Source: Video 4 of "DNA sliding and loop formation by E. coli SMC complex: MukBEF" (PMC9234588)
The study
The author uses purified proteins and single-molecule TIRF microscopy, without cells, to test how MukB, its partners MukE and MukF, and ATP act on DNA. Here 48.5 kbp lambda DNA molecules are attached by both ends to a PEG-coated glass surface.

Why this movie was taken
It belongs to the tests of MukB alone, without MukE, MukF or ATP, in low-salt buffer (50 mM NaCl). From the text, this is the 100 nM MukB condition, to compare with 10 nM in another movie. The camera records two emission channels side by side. They are unlabelled: the right is most likely DNA stained with Sytox orange, the left most likely Cy5, the dye on MukB. TIRF lights only a thin layer at the glass, so DNA floating away from it looks dimmer. The printed clock runs from 0.0 to 14.9 s; whether it shows true elapsed time is uncertain. Scale bar 2 µm.

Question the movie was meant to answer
Do the shape, movement or brightness of the tethered DNA molecules change over time with MukB alone at this concentration, and if so, how and when?

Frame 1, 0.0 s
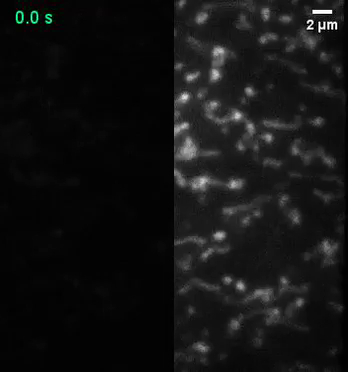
MukB is the SMC protein of *E. coli*: a homodimer whose long coiled-coil arms join a hinge to two ATPase heads. In cells it works with the kleisin MukF and with MukE, using ATP to organise the chromosome. Here MukB is tested alone, so any change in the DNA would have to come from binding, bridging or clustering rather than ATP-driven loop extrusion. Low salt should favour this, because it screens the attraction between protein and DNA phosphates only weakly. In magnetic-tweezers work, MukB compacted DNA (PMC5709735), and it can condense DNA without ATP (PMC4725763).

The substrate is lambda DNA, about 16 µm long when fully stretched. The molecules now span only a few micrometres, as slack, often curved filaments lying mostly along one axis, probably the flow direction during tethering. That slack lets thermal motion bend them, and would let MukB gather them in. Others are compact spots, which could be molecules with close-set anchors or one free end, or already condensed DNA; one frame cannot separate these.

The probable MukB channel is almost dark. Its faint pattern follows the DNA across the field at about 4–5% of the DNA signal, as expected for Sytox orange bleed-through. Labelled MukB at 100 nM in solution should add a diffuse haze near the glass, and none shows, so either Cy5 is not being excited or MukB is not there yet. The channel therefore cannot say whether MukB is on the DNA, and this frame serves as the starting reference for DNA shape only.

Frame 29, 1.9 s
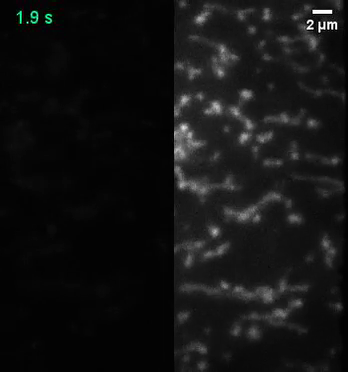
The DNA is flexing on its anchors, with no net compaction over these two seconds. Filaments bow, straighten and change outline from one moment to the next yet stay in the same places, as expected for slack molecules held at both ends and driven by thermal motion. Free lambda DNA coils relax in roughly a tenth of a second in other work, so shapes this changeable fit a still-mobile polymer.

Local DNA density also shifts reversibly. Left of centre, a molecule that began as two bright masses joined by a thin strand now carries its DNA more evenly along its length. At least that pair of masses was therefore not locked by stable bridges; probably slack had gathered there briefly, or moved closer to the glass, where TIRF excites it more. Persistent spots remain ambiguous.

The probable MukB channel stays almost dark, without even the haze that labelled protein in solution should give, so it still says nothing about MukB binding. What the DNA shows is that, whether or not MukB is bound, these molecules are not being visibly gathered in.

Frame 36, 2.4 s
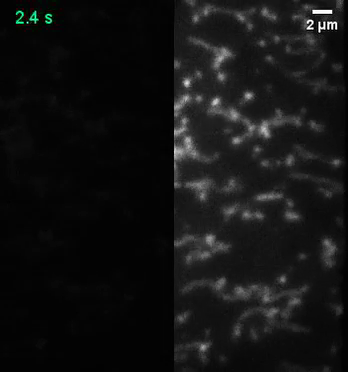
The DNA keeps rearranging by thermal motion, and neighbouring molecules now meet and part without any net compaction. Near the centre, compact masses spread and join adjoining filaments into a branched chain over about half a second. Meanwhile, the dense DNA at the left edge loosens into separate strands, and the short rod below the chain thins in the middle, leaving mass at both ends. Changes in opposite directions at once fit slack polymers exploring shapes better than progressive gathering by MukB. The new contacts could be MukB bridges, but crossings closer than the optical resolution would look the same; a bridge should persist while the rest of the molecule moves.

The long filament in the lower field, about 13 µm end to end, now resolves into an arched piece and a second, offset piece, so it was probably two or more tethered molecules lying in line.

The probable MukB channel is still dark everywhere, so it cannot show whether MukB sits at these contacts.

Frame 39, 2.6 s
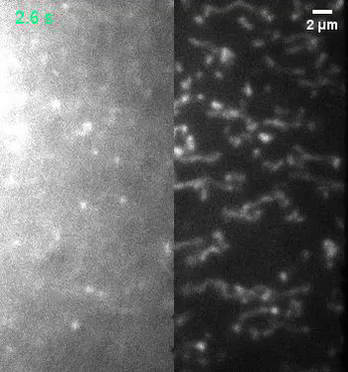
MukB is probably already in solution and on some of the DNA, and becomes visible here because Cy5 excitation or exposure was switched on. Its channel brightens across the whole field, DNA-free areas included, within about 0.1 s, with no wave of arrival or gradual build-up of foci, so this is unlikely to be sudden binding. The haze probably contains freely diffusing MukB, and its gradient uneven illumination.

Several discrete foci match DNA masses or filaments if the two channels are slightly offset, suggesting patchy MukB clusters on DNA. The signal that follows the DNA rises about fivefold while the DNA itself does not brighten, so Sytox orange bleed-through can supply only about a fifth of it. Some equally bright DNA spots also lack a clear focus, as expected if MukB binds unevenly.

The DNA stays mobile: the central branched chain separates into pieces, while the short rod below bends and meets neighbouring masses. MukB therefore is not visibly locking these contacts or compacting the DNA overall.

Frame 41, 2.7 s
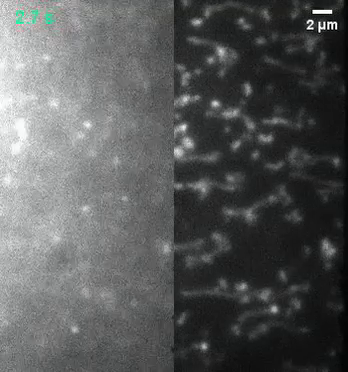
MukB appears to sit in patches on the DNA and stay with them as the polymer moves. With one constant sideways offset between channels, nearly all strong MukB foci fall on DNA masses or filaments, although DNA covers only about a quarter of the area, and several persist over this 0.1 s, longer than freely diffusing protein would linger. The foci are not in proportion to the DNA: the one on the central chain is strong over modest DNA, while the compact mass below the right end of the arched filament has almost none. Bleed-through would not do this.

The haze fades, most strongly at the left, unveiling bright masses that roughly match the dense DNA there; they need not be newly formed. Photobleaching or settling excitation is likelier than MukB leaving solution so quickly.

The DNA is not compacting overall. The left-edge ring resolves into compact masses and a loop near mid-field closes into a knot beside a MukB focus, but the left part of the long lower filament straightens. The knot could be a MukB bridge or thermal slack; its persistence would help distinguish them.

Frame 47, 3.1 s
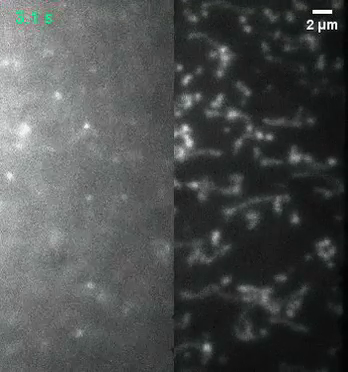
MukB stays in patches on the DNA, and some move with it, but this binding does not hold the molecules compact. Left of centre, a compact mass carrying a MukB focus opens into an elongated shape over about 0.3 s, and the focus shifts with it. The central chain splits: its lower knot comes free and the filament straightens into an arch, so their contact was probably a brief overlap or weak bridge. The chain's MukB focus stays within about 0.3 µm of its place, on the filament, and the departing knot takes no clear focus with it. This MukB is therefore not fixing the two together; its DNA is probably close to an anchor.

Elsewhere, a diffuse coil right of centre tightens without an obvious MukB focus, the right-edge mass opens into a ring, and lower molecules merge into a tangle. These opposing changes still fit thermal motion. The MukB haze keeps fading, probably by photobleaching or settling excitation.

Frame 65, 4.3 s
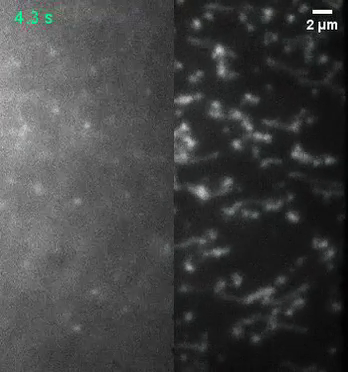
MukB remains in patches on DNA that folds and reopens, with no net compaction over 1.2 s. The knot below the central chain tightens into a bright spot, then relaxes into a short rod within about half a second. The dense upper molecule opens into a crescent and gathers again. The arched filament lower down slackens into separate masses, while a faint long filament emerges at upper right, probably as DNA nears the glass. Such reversals favour thermal motion, perhaps with brief MukB bridges, over progressive condensation.

One MukB focus left of centre shifts more than 1 µm with its DNA mass, as expected for carried protein. Another appears on a newly dense mass and is brighter than bleed-through from that DNA would be, so MukB probably gathered with it. The focus on the central chain stays fixed while nearby DNA moves, so it probably sits near an anchor, though MukB stuck to the glass beside the DNA is possible. Fading haze and foci still fit photobleaching.

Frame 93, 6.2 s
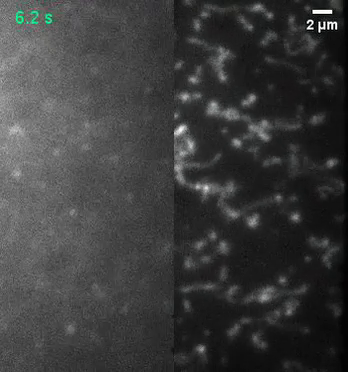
The DNA still folds and reopens on its anchors without net compaction, although one contact now looks like a possible MukB bridge. In the central chain, an X-shaped junction persists for roughly half a second or more while its arms bend, and a MukB focus lies at it. That focus has kept the same place, within about 0.4 µm, since before the chain split and rejoined, so it does not report the junction. Anchors set close together or overlapping molecules could equally hold such a crossing.

Other gatherings reverse. The dense mass at right spreads into a faint arch, contracts to a spot, then spreads again. Below centre, separate masses open into two near-parallel strands, then re-form as a bent filament beside a compact knot. The MukB focus here sits at the bend of the filament, nearly 2 µm from the brighter knot, which has none: MukB follows its own sites rather than the densest DNA.

Several earlier MukB foci weaken while DNA remains at those sites, and the haze fades too, by about a tenth. Photobleaching of both is the simplest reading; unbinding, or spreading of MukB along opened DNA, could add to it.

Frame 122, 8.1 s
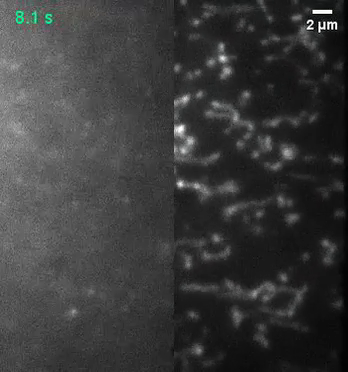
The possible MukB bridge in the central chain does not last. Its junction persists in changing form to about 7.1 s, then breaks up by 7.8 s into a hooked filament and separate masses. It was therefore either a reversible MukB contact or overlapping molecules, not a stable crosslink.

The DNA still shows no net compaction. The diffuse mass to the right of that chain gathers, spreads and gathers again, while strands in the lower field separate into an open loop. Its joined ends could be a bridge, a crossing or one slack molecule folding back. Below centre, the arched filament puts out a thin side strand from about 7.2 to 7.9 s and takes it back, probably a slack loop or an untethered end.

One MukB focus in the lower field jumps about 1 µm between 7.1 and 7.4 s with a DNA mass, while the brighter compact mass at right lacks a clear focus, as expected for MukB bound at particular places. The MukB signal on DNA falls by roughly a tenth over this interval and the haze by about half as much, so a shared loss of dye or excitation probably explains most of the fading; slow unbinding could add to it.

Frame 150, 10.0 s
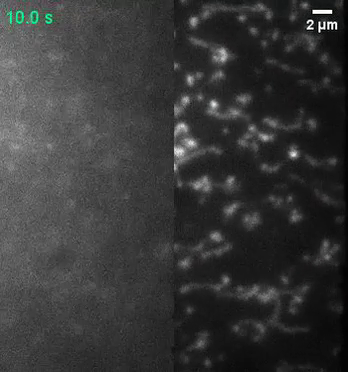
The best example so far of MukB carried by DNA is the focus in the lower field, which follows the compact left end of a filament through small shifts until about 9.7 s. Its signal is roughly ten times what bleed-through from that DNA would give. By 10.0 s that DNA has opened into a ring and no focus is visible. MukB may have spread along the opened DNA, unbound, bleached or left the TIRF layer with it.

The DNA still folds and reopens without net compaction. The open loop in the lower field loses its shape by 8.4 s, so its joined ends were no lasting bridge. Below centre, the filament again sends a thin strand sideways for over half a second, then gathers into two compact masses by 10.0 s; the strand was probably a slack loop or untethered end. The left-edge DNA opens into a ring near 9.0 s and regroups. At right, a mass spreads and recompacts without a clear MukB focus, showing that gathering need not involve visible MukB clusters.

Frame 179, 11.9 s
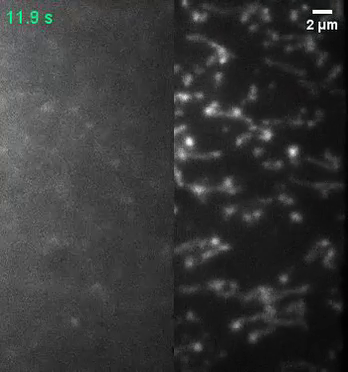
The central chain re-forms within about 0.2 s of being apart and stays joined to about 10.6 s. The linking strand is too faint to follow near 10.8 s, then links the molecules again from about 11.0 to 11.9 s as it thickens, straightens and kinks. MukB foci match the upper node and the long-standing fixed place where the strand meets the lower molecules, but not the bright lower mass, which lies more than 1 µm away. A MukB bridge at the meeting place remains possible. However, the fixed focus was there when the chain was apart too, and closely set anchors could bring these neighbours back into repeated overlap.

The lower-field MukB focus is visible again by 10.1 s at nearly the same place and lasts to 11.9 s, matching a compact DNA mass. So quick a return to the same DNA suggests the cluster had left the TIRF layer or spread for a moment rather than bleached; loss and rebinding is less likely but possible.

The DNA still shows no net compaction. Masses below centre draw out into a long filament by 10.6 s and separate again by 11.9 s. The bright mass at right opens and recompacts without a clear MukB focus, consistent with thermal motion.

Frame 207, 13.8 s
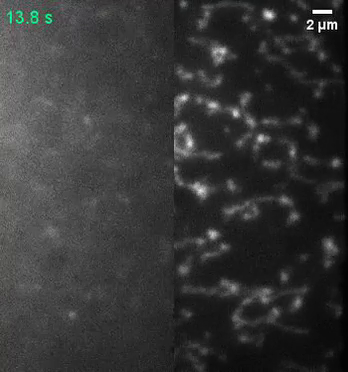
The central chain's molecules keep returning to the same contact, so their anchors are probably close together; a reversible MukB bridge is still possible. Their crossing holds until about 12.8 s as the diagonal filament thickens and bends, then the chain breaks into separate nodes by 13.4 s and rejoins as a branched junction at 13.8 s. A MukB focus lies at this re-formed junction, but it is at or close to the place that has carried one in most frames, joined or apart, so MukB was probably already bound to one molecule there.

The lower-field MukB focus dims at 12.2–12.3 s, returns by 12.5 s and now sits at the left bend of a loop about 5 µm wide. At this moment, MukB keeps a compact cluster even though its DNA is spread out, unlike at 10.0 s, so the cluster does not depend on the DNA being folded up.

The DNA still shows no net compaction. One molecule at the top gathers into a bright spot, while the left-edge DNA opens into a ring, the bright mass at right uncoils into a curved strand, and the masses below centre draw out into an arch.

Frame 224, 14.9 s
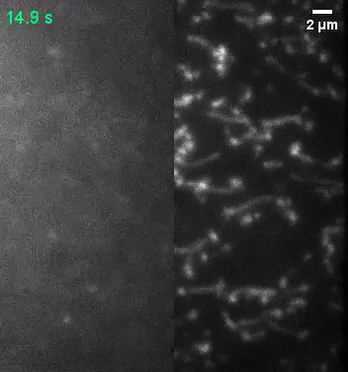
MukB is still in patches on the DNA, but the DNA keeps folding and reopening without net compaction up to the end. The lower-field MukB focus dims briefly near 14.2 s, then ends about 0.8 µm from where it was, still at the left bend of DNA whose loop has opened into a curved strand. The cluster therefore neither needs a compact fold nor holds the loop shut.

In the central chain, the branched junction loosens into separate masses by about 14.3 s and is a crossing again at 14.9 s. The MukB focus there is now near the limit of detection and comes and goes from frame to frame, whether the molecules are joined or apart. This favours neighbouring anchors over a MukB bridge, though unlabelled or bleached MukB could be missed. Meanwhile, the dense upper molecule spreads into branches and regathers; a MukB focus grows clearer on it from about 14.6 s, too bright for bleed-through, probably protein drawn in with the DNA.

Overall, the DNA's shape and local brightness change constantly and reversibly, with no directional trend and no slowing. Because MukB was probably present from the start, earlier or slower condensation cannot be excluded.

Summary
Each slack lambda DNA molecule is held to the glass at its anchors, so thermal motion can bend and fold it. MukB, an SMC homodimer, could gather that slack by binding or bridging DNA; without ATP or MukEF, motor-driven loop extrusion is not expected. From 0.0 to 14.9 s the DNA bows, coils and reopens constantly. Some molecules return almost to their starting shapes: the arched filament below centre and the two-mass molecule left of centre look much alike at 0.0 and 14.9 s.

MukB's channel is dark until about 2.6 s, then brightens everywhere at once, probably because excitation was switched on; before that it carries only a few per cent of DNA bleed-through and says nothing about binding. Afterwards patchy foci sit on DNA and are too bright, and too uneven relative to the DNA, to be bleed-through. Some move with it (3.1, 4.3, 7.1–7.4 s); others stay in place, as on the central chain. Foci and haze fade together, but one focus in the lower field is found in nearly every frame to 14.9 s. Junctions in the central chain form and break repeatedly (2.4–14.9 s), so none acts as a stable crosslink.

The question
The movie answers this partly. The DNA's shape, position between anchors and local brightness change throughout, but reversibly. Shapes lose most of their resemblance to themselves within about 0.3 s, as fast at the end as at the start, and from about 3 s on the area holding half the DNA signal stays level. There is thus no visible net compaction or slowing. The 0.0 and 14.9 s frames show this best; at 10.0 s the lower-field DNA is an open ring, and at 14.9 s a curved strand. Brightness shifts reflect folding or height above the glass as well as DNA density.

The movie cannot show whether MukB causes any of this. It has no known MukB-free interval, and MukB was probably present before recording; in other work MukB began condensing DNA as soon as it arrived (PMC4725763). Slow condensation could also take longer than 15 s: in two other movies of this paper, whose conditions are not given here, DNA stiffens and gathers into bright spots over one to several minutes. The effect of concentration needs the 10 nM movie, and rates depend on the uncertain clock.

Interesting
1. *A MukB cluster without a compact fold.* The lower-field focus wanders more than 1 µm, so it is not stuck to the glass or fixed at an anchor, and it sits at a DNA bend at 13.8 and 14.9 s while the loop opens. MukB may cluster locally without closing loops, or favour a bend or a loose end. Sure of binding, unsure of the cause. Test: single-dye step counting, and DNA with mapped anchors and ends.

2. *Recurrent contacts in the central chain.* Its molecules meet and part repeatedly (2.4–14.9 s) beside a MukB focus that stays within about 0.4 µm whether they are joined or apart. Closely set anchors are likelier than weak MukB bridges, although *Bacillus subtilis* SMC bridged neighbouring DNAs without ATP (PMC4725763). Sure of the contacts, unsure of bridging. Test: compare contact lifetimes with and without MukB, and in higher salt.

3. *Foci fade with the haze, but unevenly.* From about 3 s the haze and the total MukB signal on DNA both fall by roughly half, which suggests bleaching or dimming excitation more than unbinding. Yet the fixed focus on the central chain loses about three quarters, and the mobile lower-field one only about a third. MukB may exchange faster, or recruit more protein, at some sites. Low confidence. Test: vary laser power, or wash in MukB carrying a second dye.

